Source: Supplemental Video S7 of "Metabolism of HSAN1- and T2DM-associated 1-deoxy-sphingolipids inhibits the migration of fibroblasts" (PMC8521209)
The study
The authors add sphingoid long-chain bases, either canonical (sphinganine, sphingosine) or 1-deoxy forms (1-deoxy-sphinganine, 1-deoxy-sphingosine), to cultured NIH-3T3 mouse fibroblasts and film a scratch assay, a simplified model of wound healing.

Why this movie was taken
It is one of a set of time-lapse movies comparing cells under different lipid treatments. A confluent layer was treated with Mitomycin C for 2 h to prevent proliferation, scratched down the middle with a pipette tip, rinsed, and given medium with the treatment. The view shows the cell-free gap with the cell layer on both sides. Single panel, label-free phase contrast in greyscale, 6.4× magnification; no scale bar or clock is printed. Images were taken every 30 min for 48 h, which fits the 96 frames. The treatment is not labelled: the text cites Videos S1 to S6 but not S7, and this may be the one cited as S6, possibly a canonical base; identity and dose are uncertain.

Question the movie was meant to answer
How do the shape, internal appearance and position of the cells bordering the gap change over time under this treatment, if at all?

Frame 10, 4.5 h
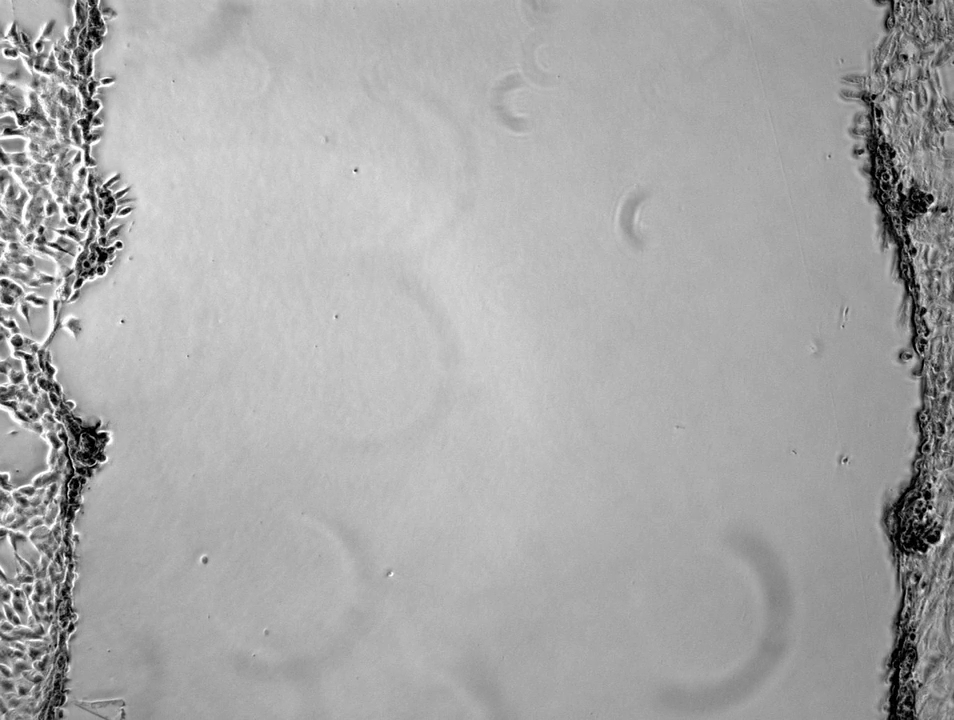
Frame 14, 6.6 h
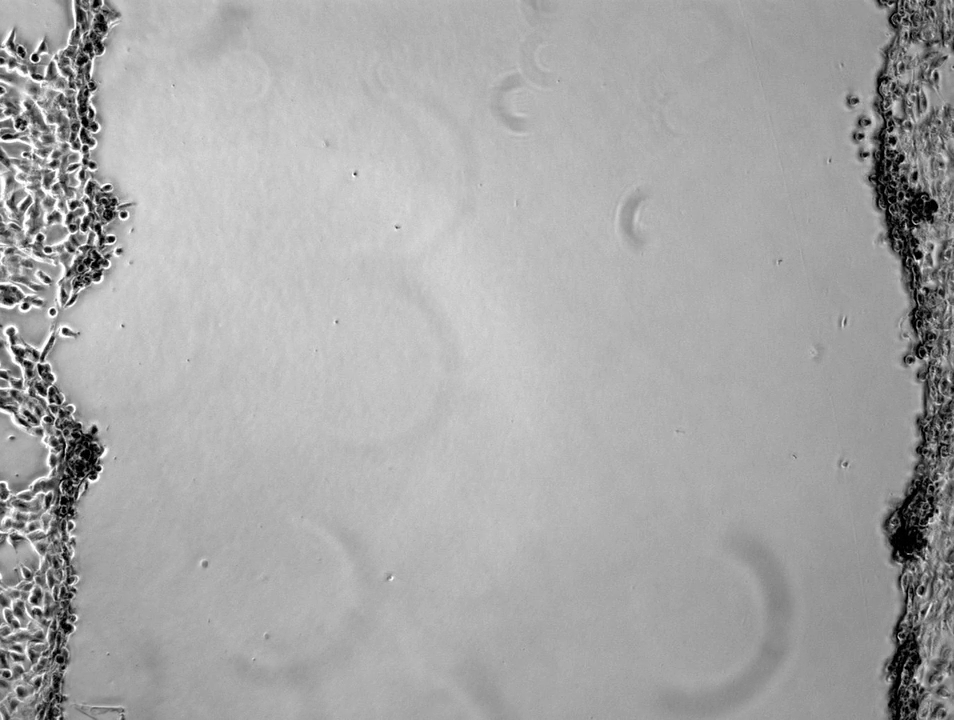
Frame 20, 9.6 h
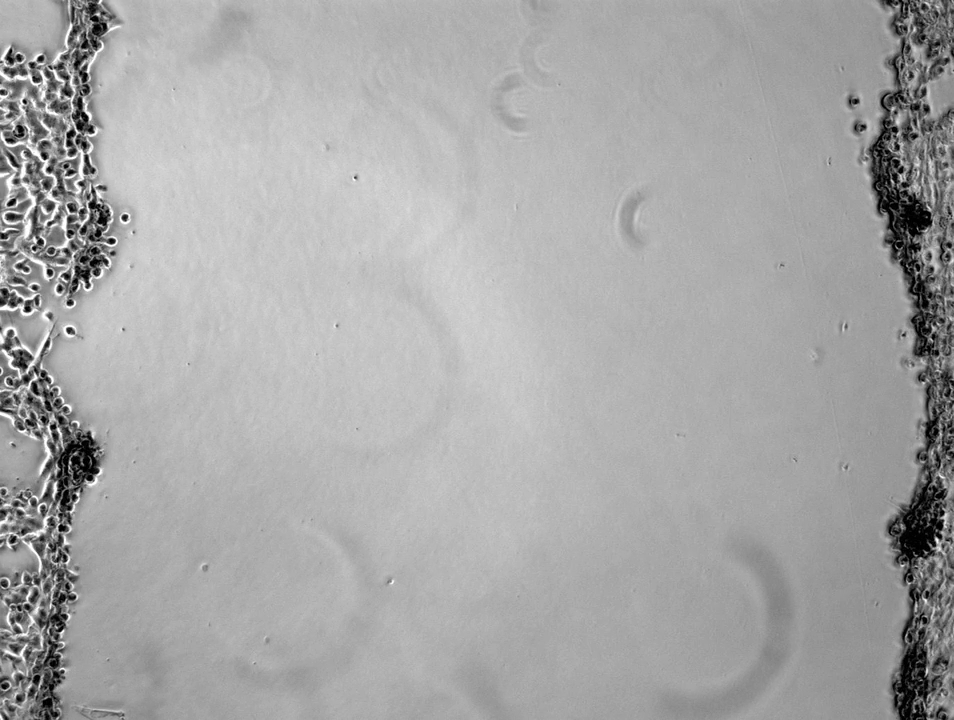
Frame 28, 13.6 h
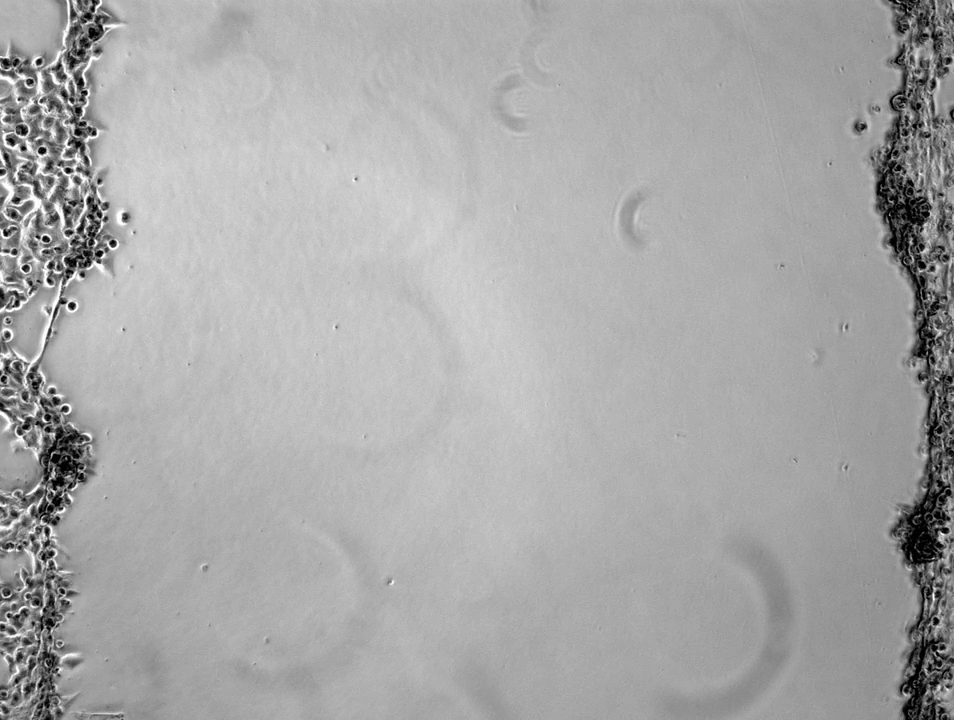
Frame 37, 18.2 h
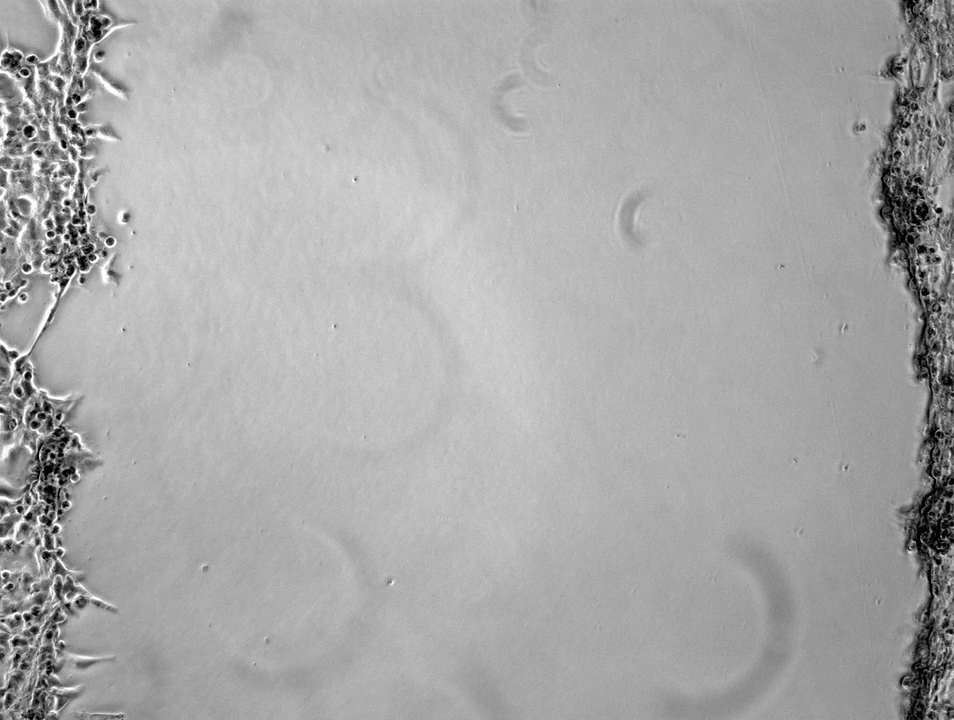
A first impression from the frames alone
Delayed rounding of most visible left-sheet cells, followed by respreading without a visible change of conditions. Seen: cells separate, become rounded at the edges by about 6.6 h and in the left interior by 8 to 10 h. From about 11 to 14 h many are angular again, and by 15 to 18 h several separate edge sites protrude within a few hours of each other. Known: mechanical recoil is fastest straight after cutting, so a collapse that deepens for 8 to 10 h and reaches cells away from the cut is not simple recoil. Inference: a shared, self-limiting cause is plausible, such as uptake and later metabolism of a long-chain base, or transient loss of adhesion signalling. The notes record the same sequence in S5, but treatments are unlabelled.

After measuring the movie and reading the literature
Fibroblasts round up, then respread, under normal sphingoid base
After scratching and addition of a normal sphingolipid building block (by list order, sphingosine), the fibroblast sheet on both sides of the gap shrinks and rounds up over about nine hours and then its edges slowly respread, an effect the source paper already reports.

Limits first: per-cell roundness was not measured, there is one film per treatment, the mechanism cannot be tested here, and recovery of the sheet interior is only partial by count.

What is seen: in S7 a flat fibroblast sheet opens holes within hours, cells separate, and by 6.6-9.6 h rounded cells line both edges and much of the left interior. Sheet contrast peaks at 9.1 h on both sides and rises up to 80-120 px behind both edges. Protrusions are clear from about 14-18 h, and edge cells later spread into the gap.

The clearest measure is bare area inside the original left outline. Between frames 1 and 28 it rises in 2 of 6 films (S7 0.104 to 0.270; S5 0.043 to 0.137) and ends lower in the other 4, which include the vehicle; the left edge is stalled in the same 2 films. S7 gaps close by the end (0.030). The vehicle drifts as much as S7, so drift does not explain it.

Several results limit the claim. Round objects in the S7 interior average 14 at the start, 33 at frames 16-23 and 22 at the end, so they do not return to the start. In S5 they stay high and left contrast never falls. The detector also fires in S3 and S4, and contrast rises in every 1-deoxy film. Right-side advance separates the treatments poorly. The first reader was right about delayed-looking collapse and respreading, but the rounding builds from the first hours, and 'angular by 11-14 h' is too early for most of the interior.

The supplement's ordered list makes S5 10 µM SA and S7 most likely 10 µM SO; this match is inferred, with modest support from Fig. 2A.

The source paper reports the finding: SA and SO cause an initial, dose-dependent, transient rounding with delayed migration, stronger for SO. It plots the dip in tissue area, says SO rounding was known before, and suggests S1P with data not shown. A lipid cause is well supported by the comparison with vehicle and by the paper; S1P, direct action of the base and its clearance remain untested. The nearest other paper opened, PMC4030958, shows a chronic sphingosine effect on the cytoskeleton in other cells. What is left is small: timing, reach and uneven recovery.

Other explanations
1. Mechanical recoil: 0.04. For: folded, lifted edges. Against: contrast builds for about 9 h, extends 80-120 px behind both edges in S7, and gaps do not open lastingly in the equally scratched vehicle film.

2. Mitomycin C, rinsing or medium change: 0.02. Against: the vehicle film had the same protocol (one film only) and stays flat.

3. Focus, illumination or drift artefact as the whole cause: 0.02. For: drift of about 34 px and unequal contrast on the two sides. Against: S1 drifts as much without the change; holes and separated cells are seen directly.

4. Lasting injury of part of the sheet, with healthier edge cells filling in: 0.15 as a contributor. For: interior round counts stay above the start and dark clusters persist in S7; counts stay high in S5. Against: gaps close to 0.030 bare and cells spread from the same clusters. Supplement viability captions cover 3 µM SA, not 10 µM SO.

5. Any added base would do it: 0.1. For: S3 and S4 also gain round objects (S3 dark 4 to 34, S4 bright 3 to 46), and S2 dark 7 to 68. Against: those films do not open gaps early, and their left edges advance 29-65 px by frame 28. The paper describes vacuoles in 1-deoxySO cells, which may trigger the detector (inference).

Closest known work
PMC8521209 (source, opened): same cells, same films, same transient rounding, same kind of cause. Left as additional: only the measured timing, the reach behind the edge and the slower interior recovery.

PMC4030958 (opened, passages): long-term 1.5 µM sphingosine reorganises actin and focal adhesions in mouse ovarian cancer cells. Same lipid and a cytoskeletal target; different cell, chronic low dose, more stress fibres, no transient rounding in the passages read.

PMC5937745 (abstract only): S1P slows thyroid cancer cell migration through S1P2 and Rho-ROCK; bears on the proposed mechanism only.

Ref. 56 of the source, said to describe the rounding for SO, could not be identified because the reference list is not in the text served.

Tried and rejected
First script printed nothing; redone as checks. Laplacian blob counts rise even in vehicle S1 (14 to 35), so they were dropped. The strict halo detector separates S7 and S5 from vehicle, but not from S3 and S4, so it is not used as evidence that rounding is specific to canonical bases. Sheet contrast also rises in S2, S3 and S4 and is not specific either. The specific signs kept are early bare gaps and stalled left advance. Right-side advance separates poorly: at frame 28, S7 9.6, S5 11.2, S4 10.5, S3 13.6 px, against S2 33 and S1 49 px. My earlier statements of 'slight' drift and of a count peak of 42 are withdrawn. Searches in checks found no closer open paper.

